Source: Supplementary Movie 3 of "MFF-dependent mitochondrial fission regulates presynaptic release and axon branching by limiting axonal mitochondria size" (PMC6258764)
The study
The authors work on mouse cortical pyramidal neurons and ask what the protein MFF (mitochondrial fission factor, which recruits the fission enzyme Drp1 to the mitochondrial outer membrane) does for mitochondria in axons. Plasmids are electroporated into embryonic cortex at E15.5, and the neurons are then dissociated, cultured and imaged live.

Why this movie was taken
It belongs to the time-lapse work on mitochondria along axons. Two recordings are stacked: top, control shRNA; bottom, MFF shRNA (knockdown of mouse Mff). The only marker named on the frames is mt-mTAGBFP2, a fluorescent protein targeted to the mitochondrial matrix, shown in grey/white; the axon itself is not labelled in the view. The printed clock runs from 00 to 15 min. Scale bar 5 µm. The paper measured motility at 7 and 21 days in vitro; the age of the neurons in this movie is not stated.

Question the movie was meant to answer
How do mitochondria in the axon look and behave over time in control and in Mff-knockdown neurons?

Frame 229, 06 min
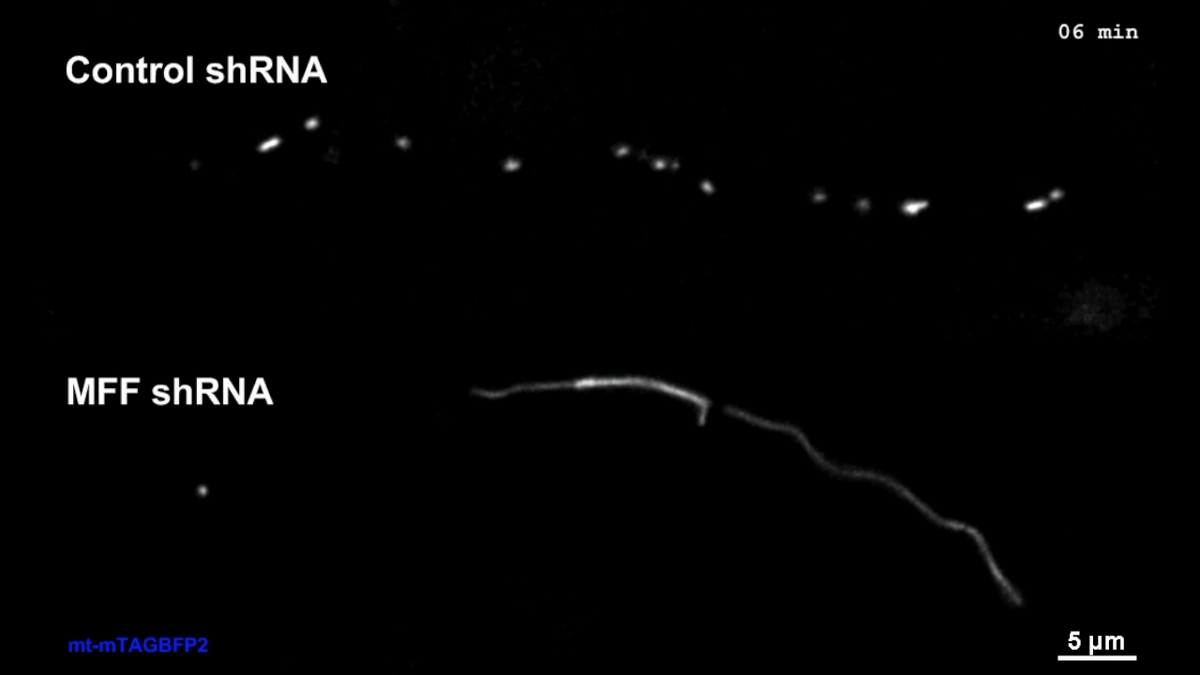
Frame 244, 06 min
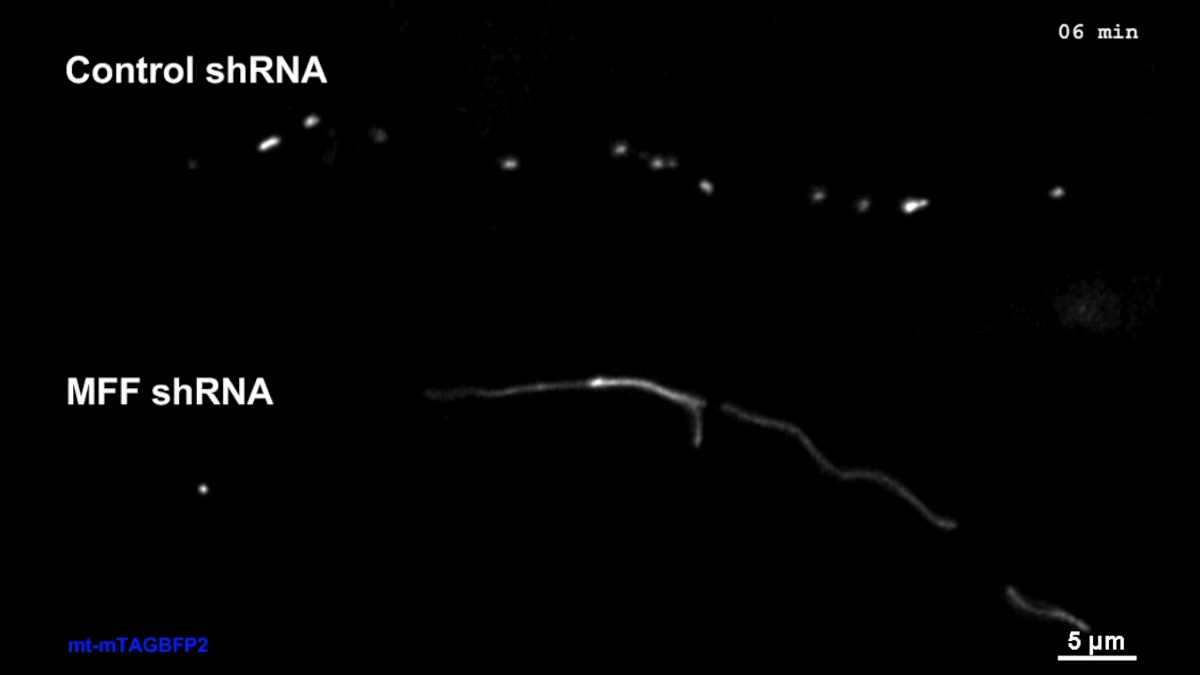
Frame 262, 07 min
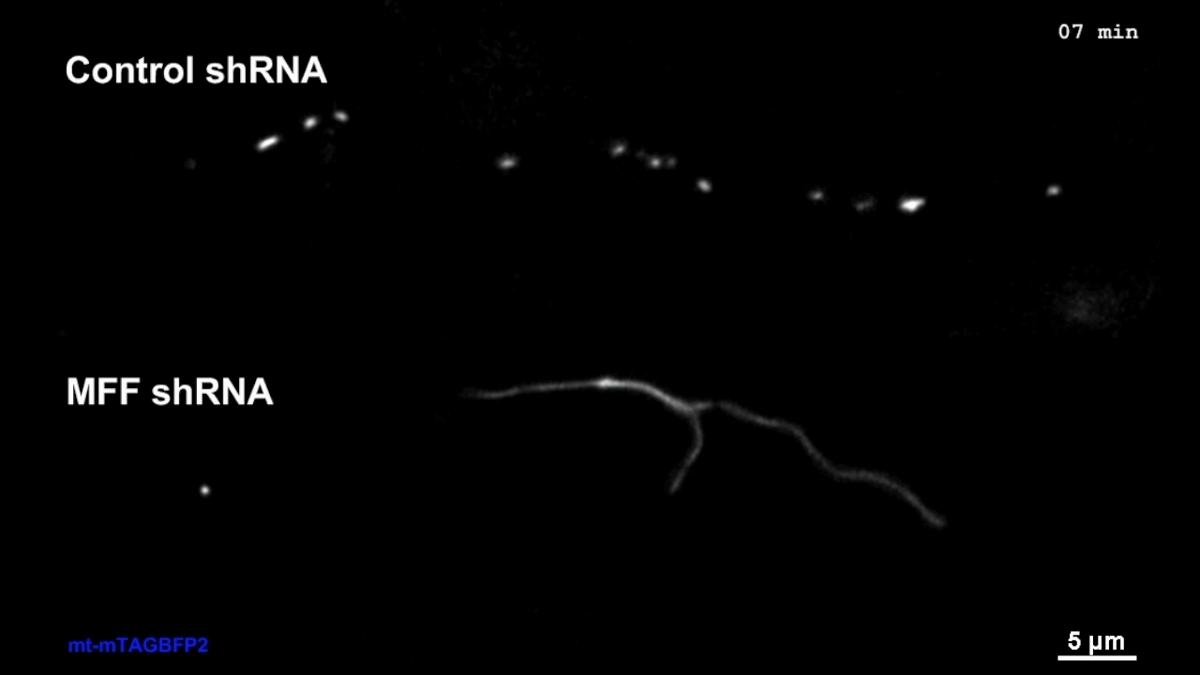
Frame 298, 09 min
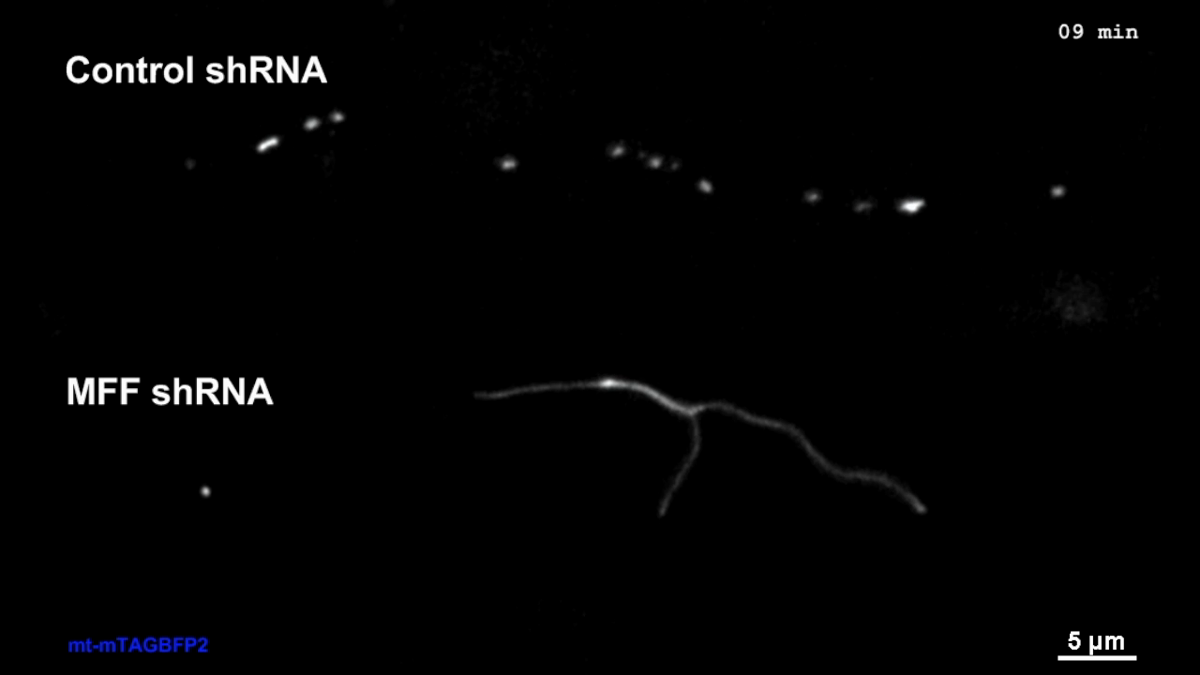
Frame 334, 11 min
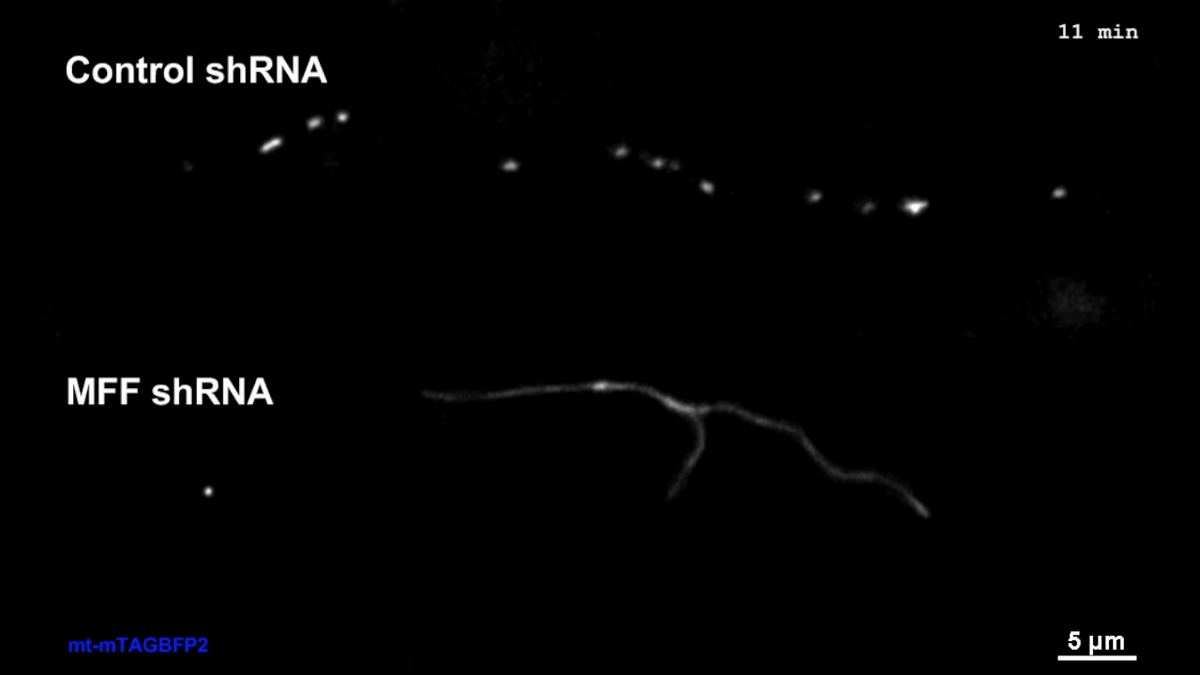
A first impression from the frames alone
The continuous matrix span lengthens from about 20 to 27 µm as the bright overlap disappears, close to the summed length of two organelles. Seen: the span from near end to branch tip is about 20 µm around 08 min, about 24 µm at 13 min and about 27 µm at 15 min, while the overlap shrinks from about 6 µm to nothing. Before they met, the first tubule was about 16 µm (03 min) and the traveller about 11 µm, which sum to 27 µm. Inference: two organelles slid apart until they lay end to end, possibly joining there. Part of the record disagrees: around frames 306-321 the overlap's rear edge moves toward the turn while the branch tip retreats, and at 13 min the span falls short of 27 µm with no overlap visible. End-to-end fusion, stretching, or a third organelle may therefore be involved. The notes leave the assignment open; this length accounting gives a testable constraint.

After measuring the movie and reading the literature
Two long mitochondria become one continuous line
In one axon lacking the fission factor MFF, two long mitochondria lay side by side, and as their overlap was used up the visible strand lengthened by about the same amount, to roughly their combined length; whether they actually fused could not be tested with the single colour used.

Two things could not be tested. One colour cannot show whether the two matrices fused, and without an axon label the 'branch' is inferred. One test also failed: once the slow trend is removed, span and overlap are hardly related (r -0.37 to +0.28). What follows rests on one event in one axon.

In this Mff-knockdown axon a long mitochondrion ran into a resting one and lay along it. About two minutes later one strand turned into a probable side branch. The first reader saw the strand lengthen as the doubly bright stretch shrank, ending near the summed length of two organelles. That is really there.

Before contact the resting tubule was about 14.5 µm and the traveller 10-12 µm. The strand then measured 20.5, 22.4, 23.7 and 26.9 µm, while the bright stretch fell from 6.8 to 2.1 µm. Leaving out a permanent bright spot and the fork, it fell from 4.1 to 0.2 µm. The sum stayed near 27 µm, SD 0.8. The overall trade was close to one for one at all nine threshold pairs. Matrix signal, corrected with the distal tubule, varied by 5% but dipped midway. The picture is not clipped and drift is small.

Two rigid bodies sliding apart is too simple. At 306-321 the rear edge of the overlap advanced while both outer ends retreated. Near end and branch tip tended to step together (r about 0.66), past a bright point that hardly moved. This is suggestive only: it weakens at a stricter threshold, leans on a few large steps, fails at 271-304, and in 247-304 the distal tubule shared the steps too. At the end the near end jumped back about 5 µm, the tip followed by 3 µm and no gap opened. I therefore think they were linked and elastic. The near arm thinned when long, so stretching contributes, notably to the final 29 µm sum.

Movie 2 shows what proven fusion looks like in this knockdown: two colours joined, lengths added, colours mixed, once, end to end. The paper reports such fusions, seldom followed by fission. Its figure for Movie 3 plots only motility. A fly study already infers fusion from overlap, size change and joint movement. A meeting abstract says only about one contact in fourteen fuses in cortical neurons.

I judge this a measured single case of a known kind of event. Only the prolonged side-by-side stage resolving at a fork may be unusual. Photoconverting the traveller before contact would decide between fusion and tethering.

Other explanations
(1) Stretching of one organelle alone: the near arm thinned from about 1.0 to 0.75 of reference (271-316) and the last three images look stretched; it does not explain the loss of overlap at roughly constant signal. Main cause 0.12; contributor 0.6.
(2) T1 enters the branch while the traveller is the bright zone: explains co-moving ends; but in a final single-level strand the traveller's signal (about 17 against T1's 22 reference·µm) would be missing, and it is not. 0.08 unless fused.
(3) Early side fusion at about 06 min, the doubled part then unzipping: explains coupling from the start and the opposite length changes at 306-321; cannot be separated from late end fusion in one colour. 0.2, inside the 0.55.
(4) Third organelle: none seen arriving after frame 196 and no jump in signal; the distal tubule touches the stub at about 298 and may join near 355, and shared steps with it in 247-304 leave this open. 0.1.
(5) Artefact: small drift, no clipping, regular images; a focus change would move both ends outward or inward, not the same way. The faint near end does make its edge uncertain. 0.03.

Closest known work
Nearest: PMC6258764 (source, opened). Same cells and knockdown; two-colour fusion with length gain, seldom followed by fission. Differs: end to end, no long overlap, no length budget.
PMC4705540 (opened). Drosophila larval axons; calls fusion from trajectory overlap plus size change, with joint movement or reshaping afterwards, and excludes overlaps without clear size change. Same reasoning. Differs: small organelles, normal fission, fly.
PMC4798454 (opened; meeting abstract): only about 1 in 14 contacts fuses in cultured cortical neurons.
PMC3359327 and PMC10175236: not opened, seen only as search openings.
Left as new: one example of a prolonged side-by-side stage at a fork that resolves into single file at roughly constant total length. Only 8 keyword searches were made.

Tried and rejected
First crop and dot box were misplaced, corrected in a check. First centreline wandered at the fork; smoothed with a wider band. The shift test of a check was dropped as evidence for span-overlap conservation, because shifting one end breaks the co-movement of the ends rather than the trade with overlap; a check replaced it and gave no detrended relation. A traveller-only signal budget (16.6 falling to 9-13) would by itself suggest loss or transfer of material from the traveller; the subtraction under the overlap is too uncertain to use either way. Distal reference in frames 121-145 is contaminated by a bright neighbour and was not used. Searches in checks gave nothing on overlap unzipping or organelle stretching.

